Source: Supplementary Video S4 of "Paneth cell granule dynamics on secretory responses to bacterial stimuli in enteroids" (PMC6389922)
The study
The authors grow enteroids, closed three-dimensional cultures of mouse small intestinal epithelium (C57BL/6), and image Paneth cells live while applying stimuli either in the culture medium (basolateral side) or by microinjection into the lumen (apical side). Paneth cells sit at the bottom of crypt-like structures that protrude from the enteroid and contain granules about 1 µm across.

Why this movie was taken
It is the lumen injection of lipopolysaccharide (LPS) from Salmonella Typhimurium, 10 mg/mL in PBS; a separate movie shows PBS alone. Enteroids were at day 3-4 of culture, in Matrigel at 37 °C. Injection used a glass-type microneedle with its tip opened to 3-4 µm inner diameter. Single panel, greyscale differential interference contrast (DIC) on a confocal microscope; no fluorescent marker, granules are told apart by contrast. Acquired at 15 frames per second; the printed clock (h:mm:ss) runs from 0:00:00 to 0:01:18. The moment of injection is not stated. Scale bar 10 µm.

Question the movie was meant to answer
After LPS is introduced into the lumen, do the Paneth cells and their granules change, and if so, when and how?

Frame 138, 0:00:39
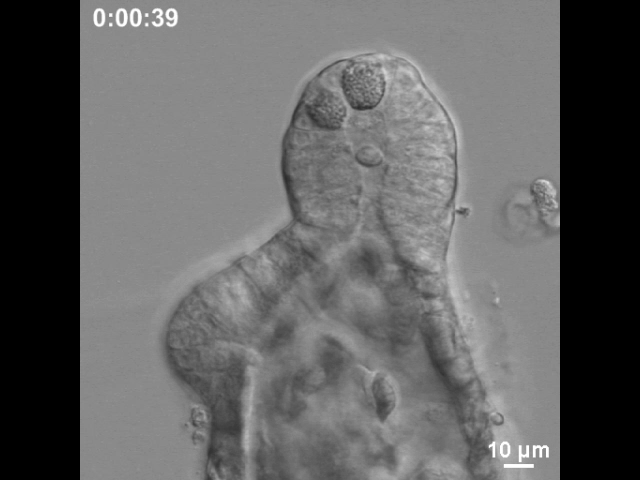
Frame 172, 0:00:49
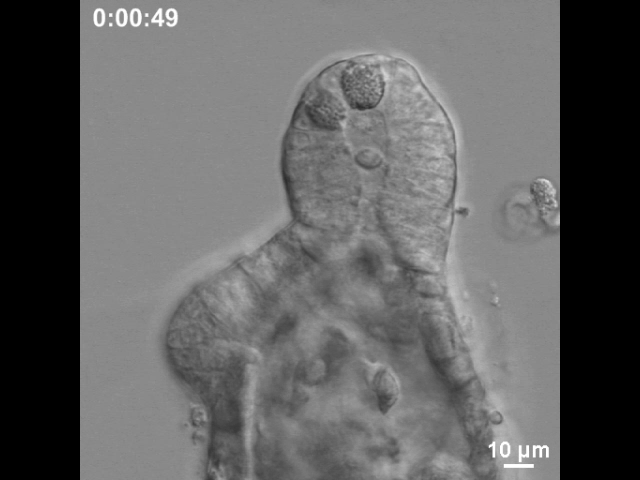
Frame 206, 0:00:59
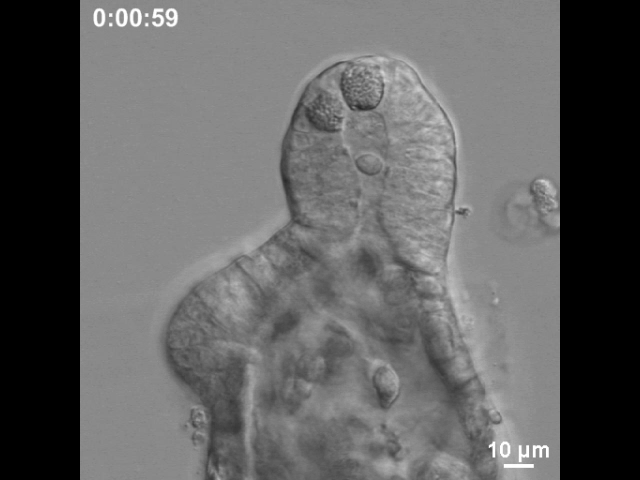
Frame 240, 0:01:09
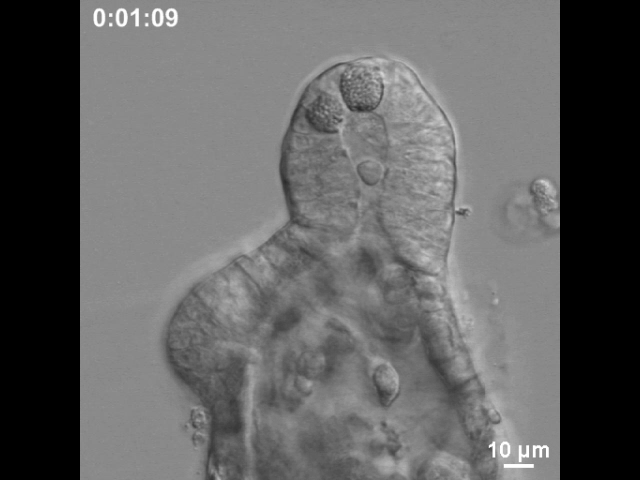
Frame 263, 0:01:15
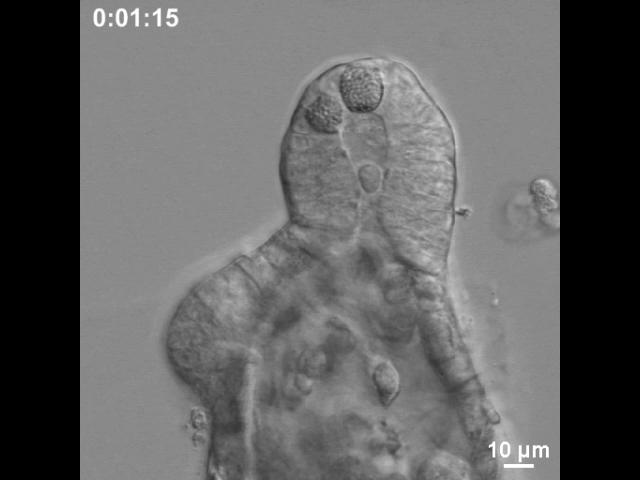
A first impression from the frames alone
The crypt-base lumen keeps enlarging, and carries its plug outward, long after injection has stopped. In the frames, the needle is gone at about 29 s. Even so, the space in front of the Paneth cells grows from about 12 x 14 µm (39 s) to about 17 x 16 µm (78 s), and the plug reverses and moves about 7 µm toward the crypt mouth without slowing. The main cavity and the outer bud width stay nearly constant. Passive recoil should slow down, and wall closure should narrow the pocket, but neither is seen. Inference: fluid enters locally, by ion-driven secretion from crypt cells, by swelling of a small amount of released Paneth content, or by seepage past the plug. If it is secretion, LPS or stretch would be triggering a crypt-flushing response within tens of seconds, separate from visible degranulation. The notes found no continued widening in the PBS movie, but that is one enteroid of each and only this one has a plug.

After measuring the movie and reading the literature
Gut crypt pocket keeps growing after LPS injection
In one film of one mini-gut, the small space in front of the Paneth cells went on growing for about 40 seconds after the LPS needle was gone, while a rounded piece of debris moved back towards the crypt mouth; whether this is fluid release, swelling of released material or simply the stretched crypt settling back cannot be told.

The cause cannot be decided from these films: there is one LPS enteroid, no depth stack, no tracer and no inhibitor. What follows is one crypt of one.

When the needle is pulled (frames 102-105), a rounded piece of luminal debris runs up into the crypt and stops at about 39 s. It then reverses and travels towards the mouth until the film ends, and the space between it and the Paneth cells grows. Pocket length rises from 13.0 to 18.6 µm and area from about 160 to 252 µm²; width rises by 1.8-3.0 µm in four rows. The plug's top edge moves 7.0 µm. Growth continues between the operator's refocus steps, so focus alone does not make it.

The first reader argued that nothing slows. That is half right. Plug speed and pocket length rate hold or rise, but widening falls by roughly two thirds or more, and the paper's 5 min panel of this same enteroid shows a pocket only a few micrometres longer. The main cavity is almost still and its debris drift dies away, yet the crypt itself is still settling: its tip moves 1.6 µm towards the mouth and its lower part widens. Shape relaxation, perhaps with loss of depth, is therefore as likely (about 40%) as a local gain of fluid or hydrated released material (about 40%).

Other films do not settle it. No other injection movie repeats the growth (0 of 3): PBS shows no systematic widening, the dye-filled crypt narrows, and the bacteria film collapses although the paper scores granule release there. That last case speaks against granule release as a sufficient cause. Carbachol without a needle does open a crypt lumen during granule release, so such growth is possible on this timescale. In the LPS film granule area hardly changes during the growth. Loss by 5 min, from the paper's outlines, would be about 0.65 pL if spherical, against a pocket gain of about 1.1 pL if round (inference).

The source paper shows the end state in Fig. 4b but does not describe it in the text I read; Fig. 3 and the supplement add nothing on it. The nearest paper opened describes organoid swelling by salt transport over hours. What is left as new is the time course of this pocket in a single crypt. LPS dependence and secretion are untested.

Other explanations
1. Shape relaxation of the stretched crypt, about 40%, equal to the first choice: shortening and widening of the bud gains area in this plane, perhaps losing depth, and squeezes the plug back. For: tip creep, wider lower bud and decaying pocket widening, near-stop by 5 min. Against: plug speed and pocket length rate do not decay. Needs z; not testable here.
2. Seepage past the plug from the main cavity, about 10%. For: possible if the plug is loose in depth. Against: flow would oppose the plug's movement. Untested, no tracer.
3. Focus or tilt alone, about 5%. For: four real refocus steps. Against: growth between steps.
4. Suction by a leaking main cavity, about 5%. For: a puncture exists. Against: walls nearly still; the paper reports no leak of dye in six other enteroids.
LPS versus generic stretch: one enteroid per condition. The S2 crypt, with a rounded body at its neck and no LPS, narrowed; it is one mild argument against a generic response.

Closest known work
Nearest opened: PMC11082751 (keyword passages): mouse small-intestinal organoids swell under TNFα, blocked by bumetanide. Same: lumen growth by epithelial secretion. Differs: over hours, whole organoid, no LPS, no injection, no Paneth pocket.
PMC6389922 (source, opened): same film; Fig. 4b shows the end state; S1 shows a crypt lumen opening under carbachol.
Titles and openings only, not opened: PMC5101536 (PGE2-driven organoid swelling), PMC7844539 (Salmonella microinjected into enteroids), PMC11999871 (lumen volume and crypt shape), PMC6893607 (Paneth secretion by isolated crypts).
Left as new: the time course of a local crypt-base pocket growing for tens of seconds after an LPS injection, in one crypt, cause unknown. Eight searches found no such report; they cover titles and abstracts of open papers only.

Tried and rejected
Refocusing as sole cause (rejected). Recoil of the whole main cavity as driver (disfavoured); recoil of the crypt itself is NOT rejected. Wall tracking of a check locked on interior texture at y135 and y150; redone in checks. Automatic outer-edge tracking in a check failed at rows 95-145 (wrong edges), so only rows 155-205 are used; row 215 had a wrong right edge too. Granule area by texture merges both cells and shifts with focus; used only within windows. S2 dye dilution as a secretion test: pocket p99 92 to 59, main cavity 69 to 55, but the pocket narrows too, so inconclusive; this could equally reflect dilution. S5 width: row 235 57 to 59 px, row 270 40 to 39 px, row 255 unreliable.

